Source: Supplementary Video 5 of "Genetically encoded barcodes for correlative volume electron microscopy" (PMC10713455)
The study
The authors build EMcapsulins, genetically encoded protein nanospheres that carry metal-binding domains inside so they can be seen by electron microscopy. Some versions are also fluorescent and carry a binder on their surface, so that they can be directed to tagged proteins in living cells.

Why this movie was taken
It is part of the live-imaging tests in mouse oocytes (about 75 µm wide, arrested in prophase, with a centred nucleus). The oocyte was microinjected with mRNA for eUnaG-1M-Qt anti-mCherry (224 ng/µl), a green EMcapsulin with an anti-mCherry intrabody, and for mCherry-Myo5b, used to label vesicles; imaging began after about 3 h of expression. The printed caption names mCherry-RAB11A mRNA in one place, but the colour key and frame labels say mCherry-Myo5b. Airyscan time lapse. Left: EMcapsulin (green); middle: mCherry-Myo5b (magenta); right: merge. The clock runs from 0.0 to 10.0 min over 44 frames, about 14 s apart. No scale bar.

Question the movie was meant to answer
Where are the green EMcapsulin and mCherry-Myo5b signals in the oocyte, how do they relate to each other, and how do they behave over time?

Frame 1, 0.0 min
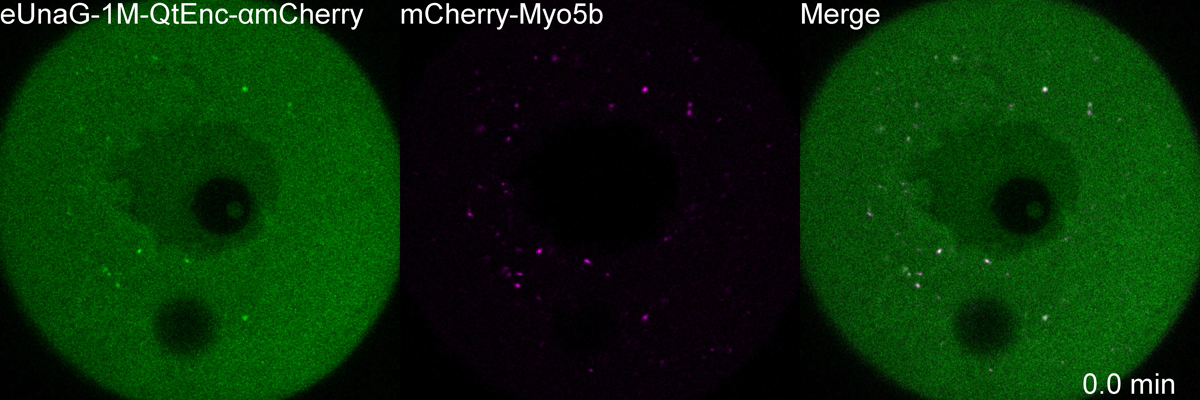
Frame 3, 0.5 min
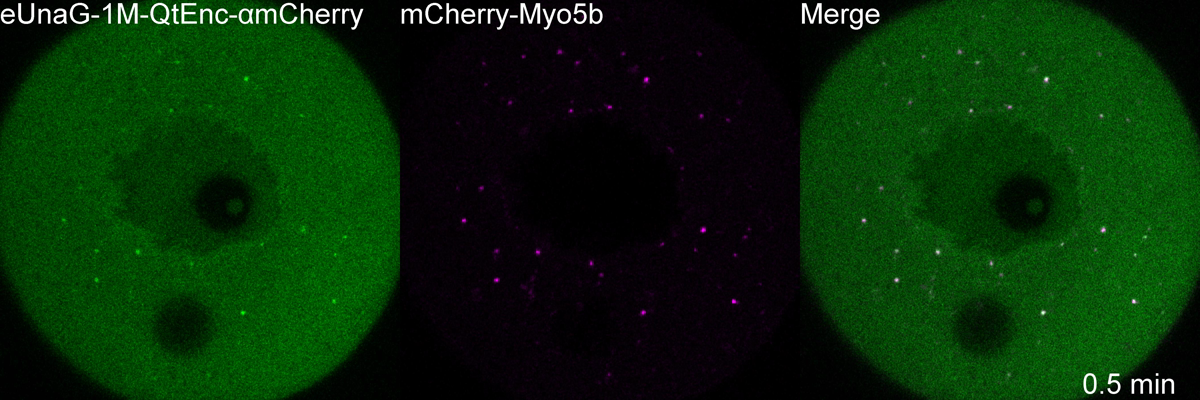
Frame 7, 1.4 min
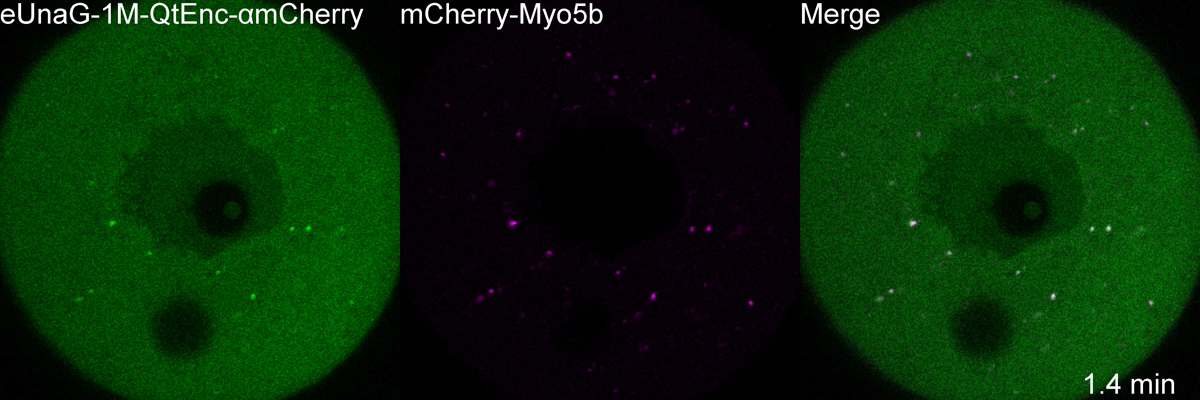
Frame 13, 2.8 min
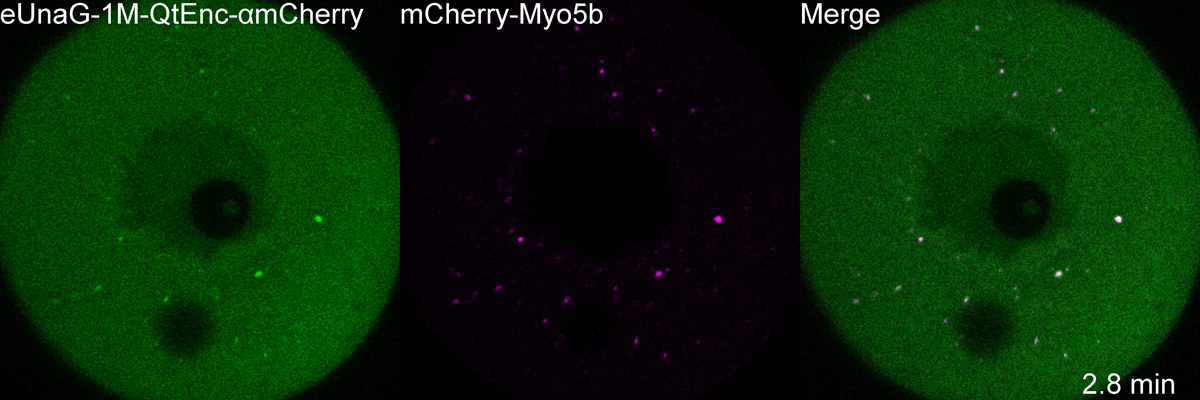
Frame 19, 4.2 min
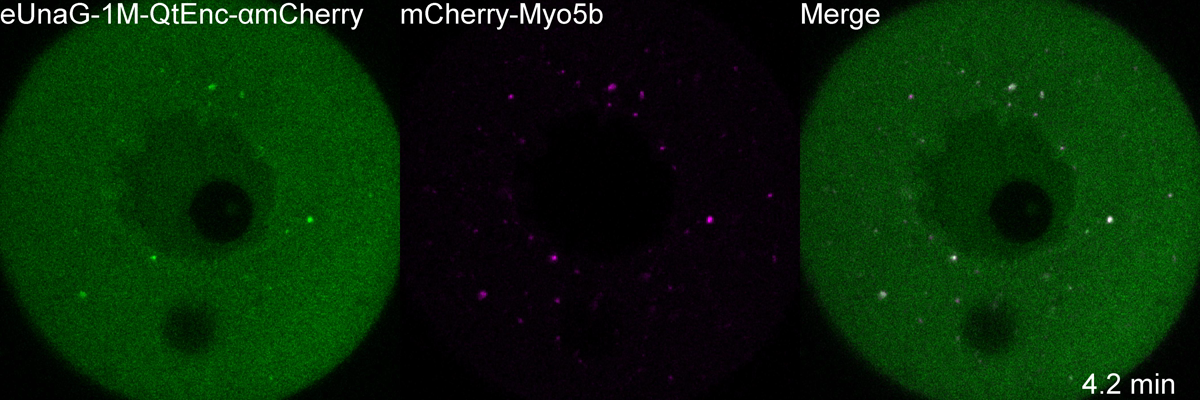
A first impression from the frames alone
The brightest Myo5b/EMcapsulin focus assembles, stays nearly in place for minutes, then splits into double-labelled pieces. Seen: double-labelled puncta occupy this small region from 0.5 min (frame 3). Two of them become one much brighter compact focus by 2.6 min (frame 12). It wanders only a few µm until 4.4 min, then smaller double-labelled puncta appear around a shrunken core at 4.7 min (frame 21). Earlier notes measured the pieces as holding about as much of both labels as the whole did. Inference: this is reversible clustering rather than membrane fusion. Multivalent anti-mCherry capsids could bridge mCherry-Myo5b on neighbouring vesicles, which would be a side effect of the labelling tool, or vesicles could meet naturally at a node of the actin network. Alignment in depth is not excluded, because only one slice was imaged.

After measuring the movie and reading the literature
A bright vesicle spot gathers, lingers, then separates
In one event in one mouse oocyte, two glowing vesicle spots came together into a spot about twice as bright, stayed together for roughly two minutes and then came apart in the image, but a single optical slice cannot say whether the labelling particles glued them, the cell's own actin network held them, or they merely overlapped in depth.

What cannot be tested comes first: there is one slice, no actin channel, no non-binding capsid and one oocyte per condition, so neither contact nor cause can be established. What is seen is one event in one oocyte.

Two double-labelled Myo5b vesicles beside the nucleus, about 3 µm apart at 1.4 min, become by 2.6 min one compact focus about twice as bright as the brighter of the two. It is the brightest and most persistent focus in the movie, above five times the median spot for 12 frames; the next lasts 7. Its brightness dips at 3.7-4.2 min and returns. At 4.7 min a smaller spot lies beside a dimmer core, and by 4.9 min there are four spots. Red in the pieces adds up to 89% and 95% of the whole, then 69%; green to 80%, 62% and 55%, and the smallest pieces are not above green noise. So the first reader's 'double-labelled pieces' holding both labels is supported for red and the core only. Nor is the focus specially still: it moves 2-8 px per frame, as other bright spots do, within about 2.7 µm.

The best control is the one oocyte with Myo5b and no capsid. It also has spots that condense from haze, brighten and fade, a similar overall brightness distribution (KS p = 0.70) and similar merge-like and split-like counts (12 and 16, against 16 and 15). But its bright tail is thinner: 13 of 1677 spots above six times the median against 44 of 2013, and its longest run above five times is 4 frames. That favours an effect of the capsid, as far as two oocytes can. The flat green to red ratio across brightness classes does not add support. Depth remains a concern, since a neighbouring focus alternates between sharp and blurred.

I lean to ordinary association in the myosin Vb and actin network plus depth movement (45%), with capsid crosslinking at 28%, overlap in depth at 22% and fusion at 5%.

The paper reports no substantial change in volume or speed, yet its Myo5b histogram has a longer large-volume tail with capsid; RAB11A volumes show no rise. Tracking excluded fusions and divisions. The paper shows agglomeration of connexin 43 by fully decorated capsids, and a similar multimeric tag clusters its target. Transient vesicle latching in mouse oocytes is known. The event is real as an image sequence and ordinary in kind; it is mainly a prompt to compare cluster lifetimes in volume, in several oocytes, with binding and non-binding capsids.

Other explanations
(1) Capsid crosslinking of vesicles, about 28%. Its needed test, binding against non-binding capsid, does not exist here. For: the shell carries anti-mCherry intrabodies; the same paper shows 240 intrabodies per shell agglomerating Cx43; the bright tail and the long bright runs are commoner with binder; the paper's Myo5b volume histogram has a longer tail with capsid. Against: green/red is flat at 0.45-0.51 across brightness classes, although crosslinking need not raise it; separation within minutes is odd for a multivalent bridge (inference); whole brightness distributions match (KS p = 0.70); mean speed unchanged.
(2) Overlap in depth or refocusing of spots that never touched, about 22%. Needed test: volumetric imaging, not available. For: single slice; the second bright focus alternates between compact and blurred (frames 16-28) and control foci condense from and return to haze; the wide-aperture red rises at frame 12 and dips at frames 17-19. Against: in-plane approach over frames 7-12, and red nearly conserved at frames 21-22.
(3) Membrane fusion then fission, about 5%. For: compact focus. Against: several pieces reappear; not resolvable at this resolution.
Bleaching, saturation and repeated frames do not explain the event.

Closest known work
Nearest: PMC5187413 (opened by passages): in mouse oocytes Rab11a vesicles form actin network nodes, myosin Vb drives the dynamics, and cortical granules latch on to Rab11a vesicles and detach, for more than 10 s. Same: transient vesicle association and release in the same cell and pathway. Left as new: one longer (about 2 min) association among Myo5b vesicles with capsids bound, cause unknown.
PMC10713455 Extended Data Fig. 6d (opened): multivalent capsid agglomerates a tagged protein. Differs: Cx43, HEK cells, no separation shown.
PMC10703698 (opened by passages): 25 nm, 60-subunit GEM tags cause aberrant clustering of soluble G3BP1 after 2-4 h. Differs: soluble protein, not vesicles.
PMC9359993 (opened by passages): Rab11 kiss-and-run with sorting endosomes, intervals of 4-7 s. Differs: HeLa and worm, seconds.
PMC2533098 (opened by passages): myosin-Vb as a dynamic tether; overexpression gives large endosomes. Differs: HeLa.
Earlier work on long-range Rab11a vesicle transport is cited in PMC5187413; I did not open it.

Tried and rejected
A first detector run gave no output and was redone. A shift of the whole spot-brightness distribution with binder was not found (KS p = 0.70), but the upper tail is heavier (44 of 2013 against 13 of 1677 above 6x median). The merge/split counter does not separate the conditions and is only modestly above its scrambled null. Capsid enrichment in bright foci was not found. Unusual immobility was rejected. Nuclear and nucleolar area as a focus proxy were too noisy. Run lengths were not measured in the RAB11A movies. My earlier statement that the contrast with the control rests largely on this one focus was too strong: it is true above 9x median, not above 6x.

